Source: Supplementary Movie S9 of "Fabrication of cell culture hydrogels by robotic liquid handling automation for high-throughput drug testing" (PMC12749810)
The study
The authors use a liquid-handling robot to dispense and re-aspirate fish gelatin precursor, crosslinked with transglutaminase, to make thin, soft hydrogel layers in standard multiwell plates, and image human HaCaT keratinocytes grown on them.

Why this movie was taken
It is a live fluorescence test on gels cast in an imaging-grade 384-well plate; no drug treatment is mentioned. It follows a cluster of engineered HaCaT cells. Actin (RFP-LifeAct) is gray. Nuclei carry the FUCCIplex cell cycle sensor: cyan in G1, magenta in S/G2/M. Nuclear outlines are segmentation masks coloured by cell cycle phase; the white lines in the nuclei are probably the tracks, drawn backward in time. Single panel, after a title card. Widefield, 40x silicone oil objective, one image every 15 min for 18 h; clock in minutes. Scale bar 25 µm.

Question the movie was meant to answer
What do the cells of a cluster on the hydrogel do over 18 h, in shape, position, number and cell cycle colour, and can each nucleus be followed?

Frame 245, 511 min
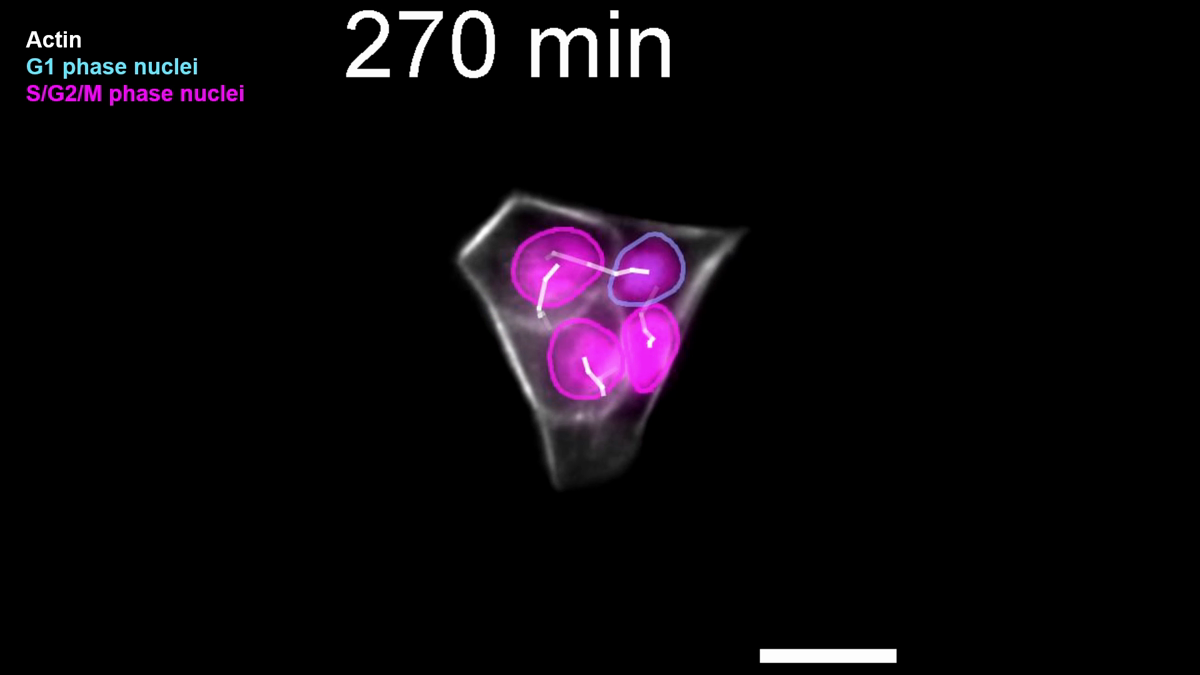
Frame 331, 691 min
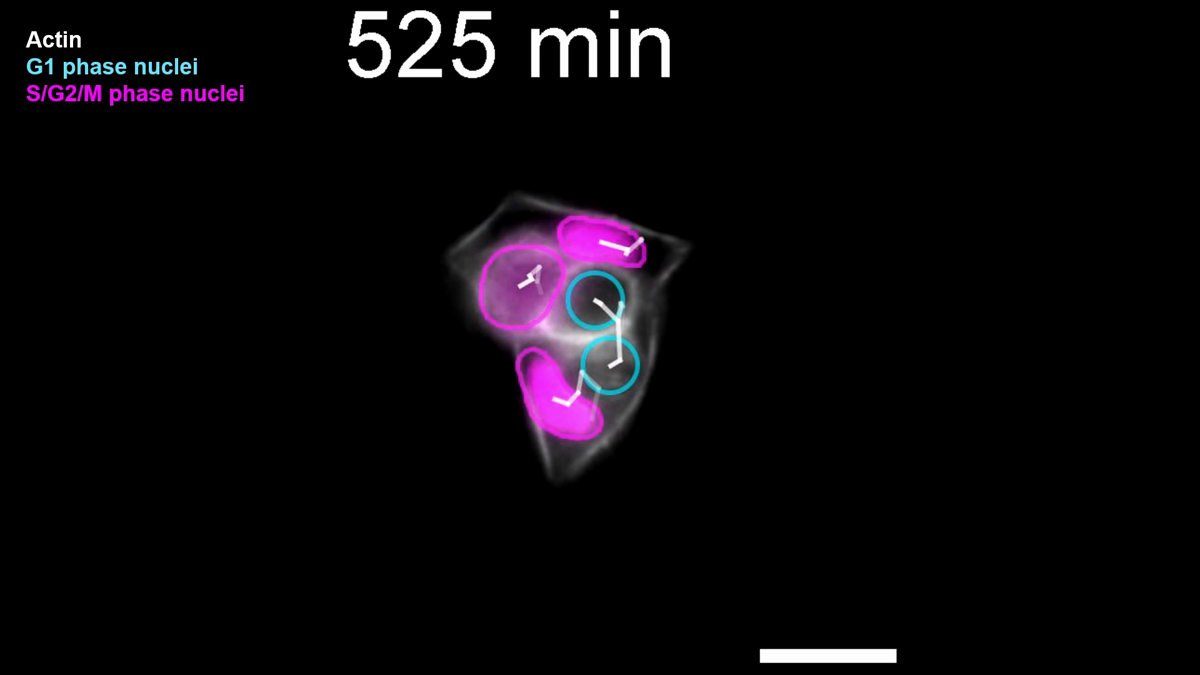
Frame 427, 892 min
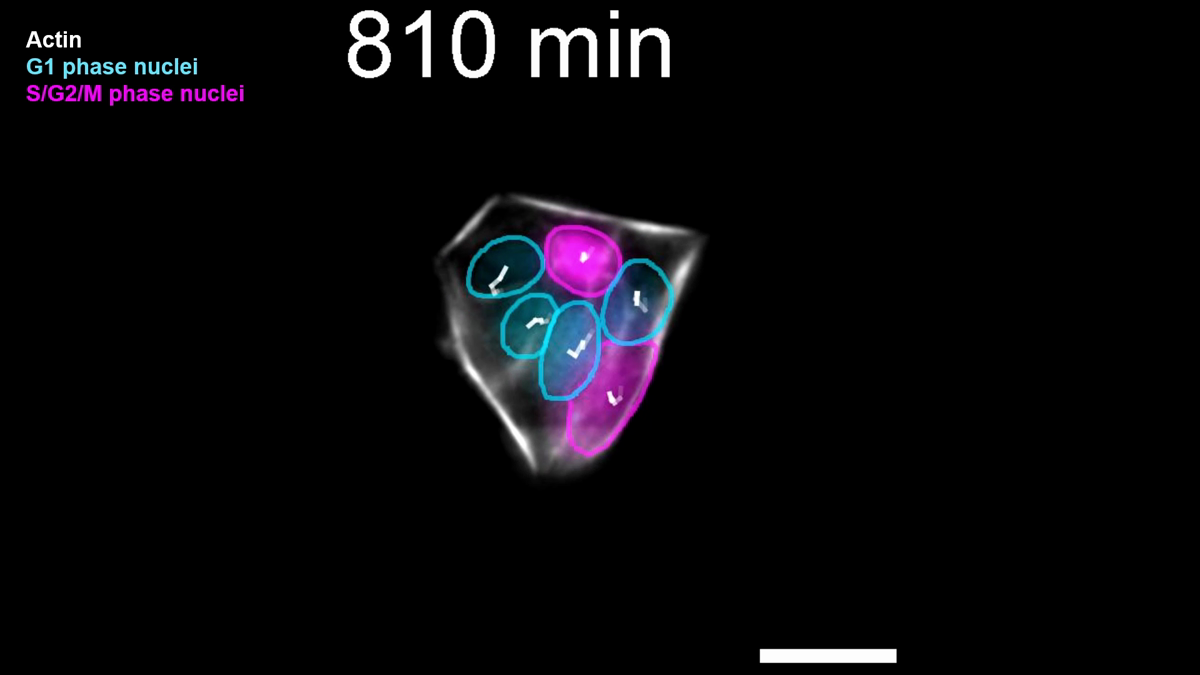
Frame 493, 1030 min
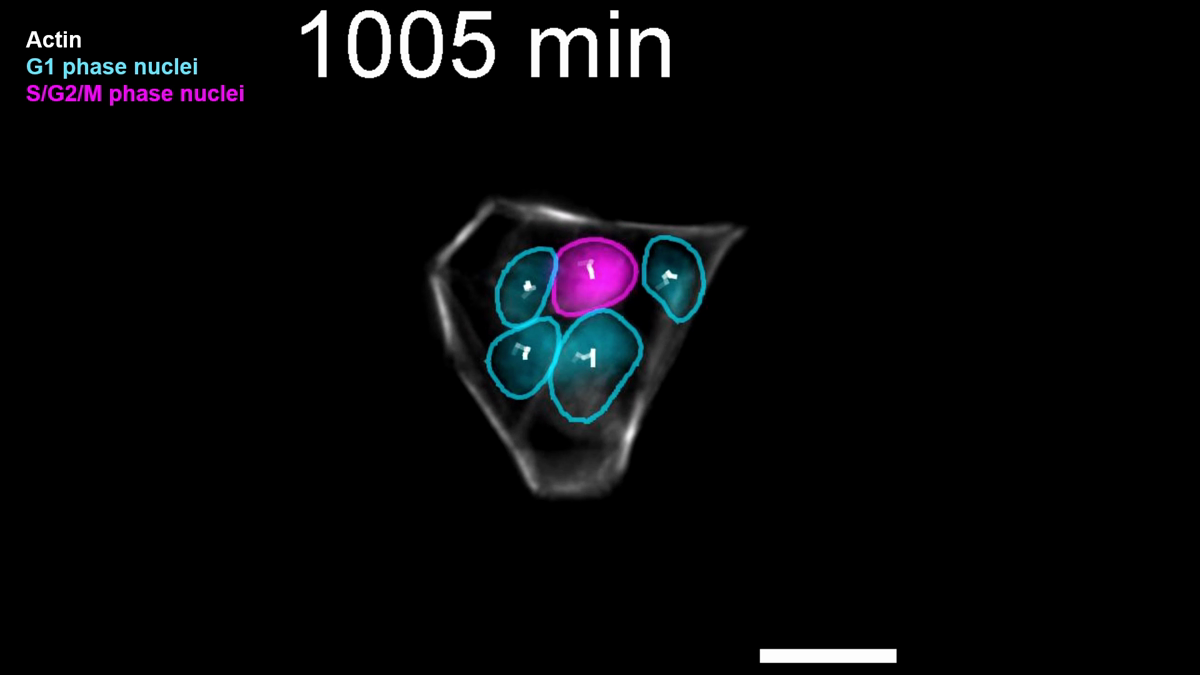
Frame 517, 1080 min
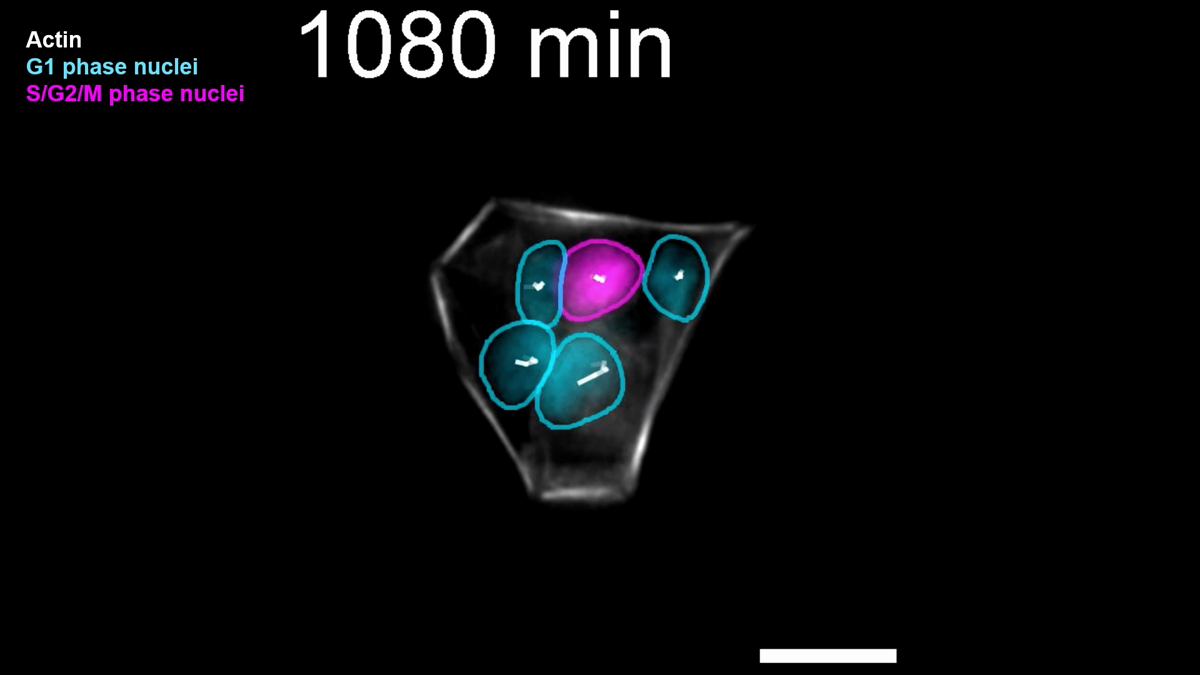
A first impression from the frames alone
Third mitosis exits without the visible pattern of the first two, so mitotic slippage or failed cytokinesis is possible. Frames: the first two dividing cells rounded up, and each had two separate daughter markers in G1 within about 45 min. In the third, the dispersed S/G2/M reporter fills an elongated region pressed along the edge at 810 min. It is only faint at 855 min and gone by 870 min, and no daughter pair is ever marked. Knowledge: APC/C destroys the geminin-type probe in a normal exit, but gradual loss during slippage would also remove it, leaving one tetraploid or binucleate cell. Inference: a normal division with unsegmented daughters is still the simplest reading. Slippage or cytokinesis failure would fit the missing pair and elongated region, and matters because the gel is meant for drug and cell cycle assays.

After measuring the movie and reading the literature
Third dividing cell's missing daughters were probably unmarked
In this keratinocyte cluster the third dividing cell loses its division-phase marker on nearly the same schedule as the other two, so the missing daughters are most likely an annotation gap in cells that are temporarily dark, although the division itself cannot be seen.

What could not be tested comes first. No chromosome or tubulin signal is shown, so whether the third cell split in two was not seen. The comparison is one cell against two.

When a cell with this sensor enters mitosis its S/G2/M probe spreads through the cell, and APC/C destroys it at exit. In cells 1 and 2 the probe steps down to about 110 units, holds, and falls from about 100 to 11 within 30 minutes. Cell 3 reads 201, 118, 109, 102, 44, 3 from 795 to 870 min. In 3 of 3 cells the loss is abrupt; cell 3 is dispersed for 60 rather than 45 min, one frame more. Slippage follows arrest with progressive reporter loss, so it is unlikely here.

The missing pair is real as an annotation. But all 4 earlier daughters were first drawn as equal circles around nothing, and their cyan probe returned only about 165-240 min after loss. The Methods name this dark stage early G1 and say daughters were recovered and linked by hand; a FUCCI study that includes HaCaT reports the same darkness. For cell 3 the return is due at 1035-1110 min and the movie ends at 1080. The likeliest cause is therefore that nobody added circles, an inference.

Several measurements go against a plain division. Cells 1 and 2 have a bright rounded actin outline; cell 3 does not clearly have one. Its probe outline has the same area as theirs, but is round at only 1 of 3 times. Three of the four lags would have let cyan return before the end, yet only one faint patch appears, at 1065-1080 min, and it may be blur. No furrow or pair of nuclei was found. A cell squeezed against the edge and under neighbours could give all of this, but so could failed cytokinesis, which probe decay cannot exclude. Soft gels do make about 23% of mitotic dermal fibroblasts fail. I keep about 77% for normal division with unmarked daughters and 15% for failed cytokinesis.

The paper does not describe this mitosis. Fig. 6c draws two undivided S/G2/M lines to the end although its own 18 h image has one magenta nucleus. Fig. 5 shows a different, static experiment. What is left is a bookkeeping gap in a demonstration figure. The unpublished tubulin channel would settle the rest.

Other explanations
(1) On-time exit, then failed cytokinesis, one binucleate cell (about 15%). For: no visible pair, poor rounding, at most one cyan patch; the gel is soft (G' about 500 Pa for 10% FG/0.5% TG; E about 1.5-6 kPa over the gels), near the 1600 Pa gel on which about 23% of mitotic dermal fibroblasts failed. Against: no positive sign, and 2 of 2 other mitoses here gave pairs. Probe decay cannot separate this from normal division. (2) Mitotic slippage (about 3%). Against: in nocodazole-arrested cells slippage follows arrest with progressive reporter loss; here the loss is abrupt and within one frame of 2 of 2 controls. (3) Death, extrusion or loss from focus (about 5%): no debris noticed, but the cell was not followed after 870 min. (4) Daughters swallowed by neighbouring masks: the lowest cyan mask jumps between 840 and 1005 min, so mask errors are real; this adds to the main reading.

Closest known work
Nearest: PMC13079876 (passages opened), FUCCI segmentation in HaCaT and HT1080: the sensor has no intensity in early G1 and very low intensity just before and after mitosis, so tubulin is needed to find nuclei. It explains dark daughters; what is left as new is only that one unmarked exit in S9 is missing from Fig. 6c. PMC4571092 (passages opened): about 23% of mitotic dermal fibroblasts fail cytokinesis on 1600 Pa gels; other cells, failure shown directly. PMC7098889 (passages opened): slippage in nocodazole with progressive reporter loss; unlike this abrupt loss. PMC7370216 (passages opened): keratinocyte slippage after mitotic-kinase loss or damage; no such treatment here.

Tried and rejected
Furrow, border and nuclear shadows in actin: a dark zone with a curved bright border near the blunt end from about 915 min cannot be assigned to one or two nuclei; the 4 earlier daughters are not clearly delimited in actin either, so this null is weak. Total magenta mixes cells; replaced by discs. Peak finding was disturbed by outlines. The first size comparison used different thresholds; replaced by one fixed rule, which weakened the claim that cell 3 is as round as the others. Single-pixel cyan values hit neighbouring masks; replaced by profiles. The late cyan patch is not counted as a daughter.

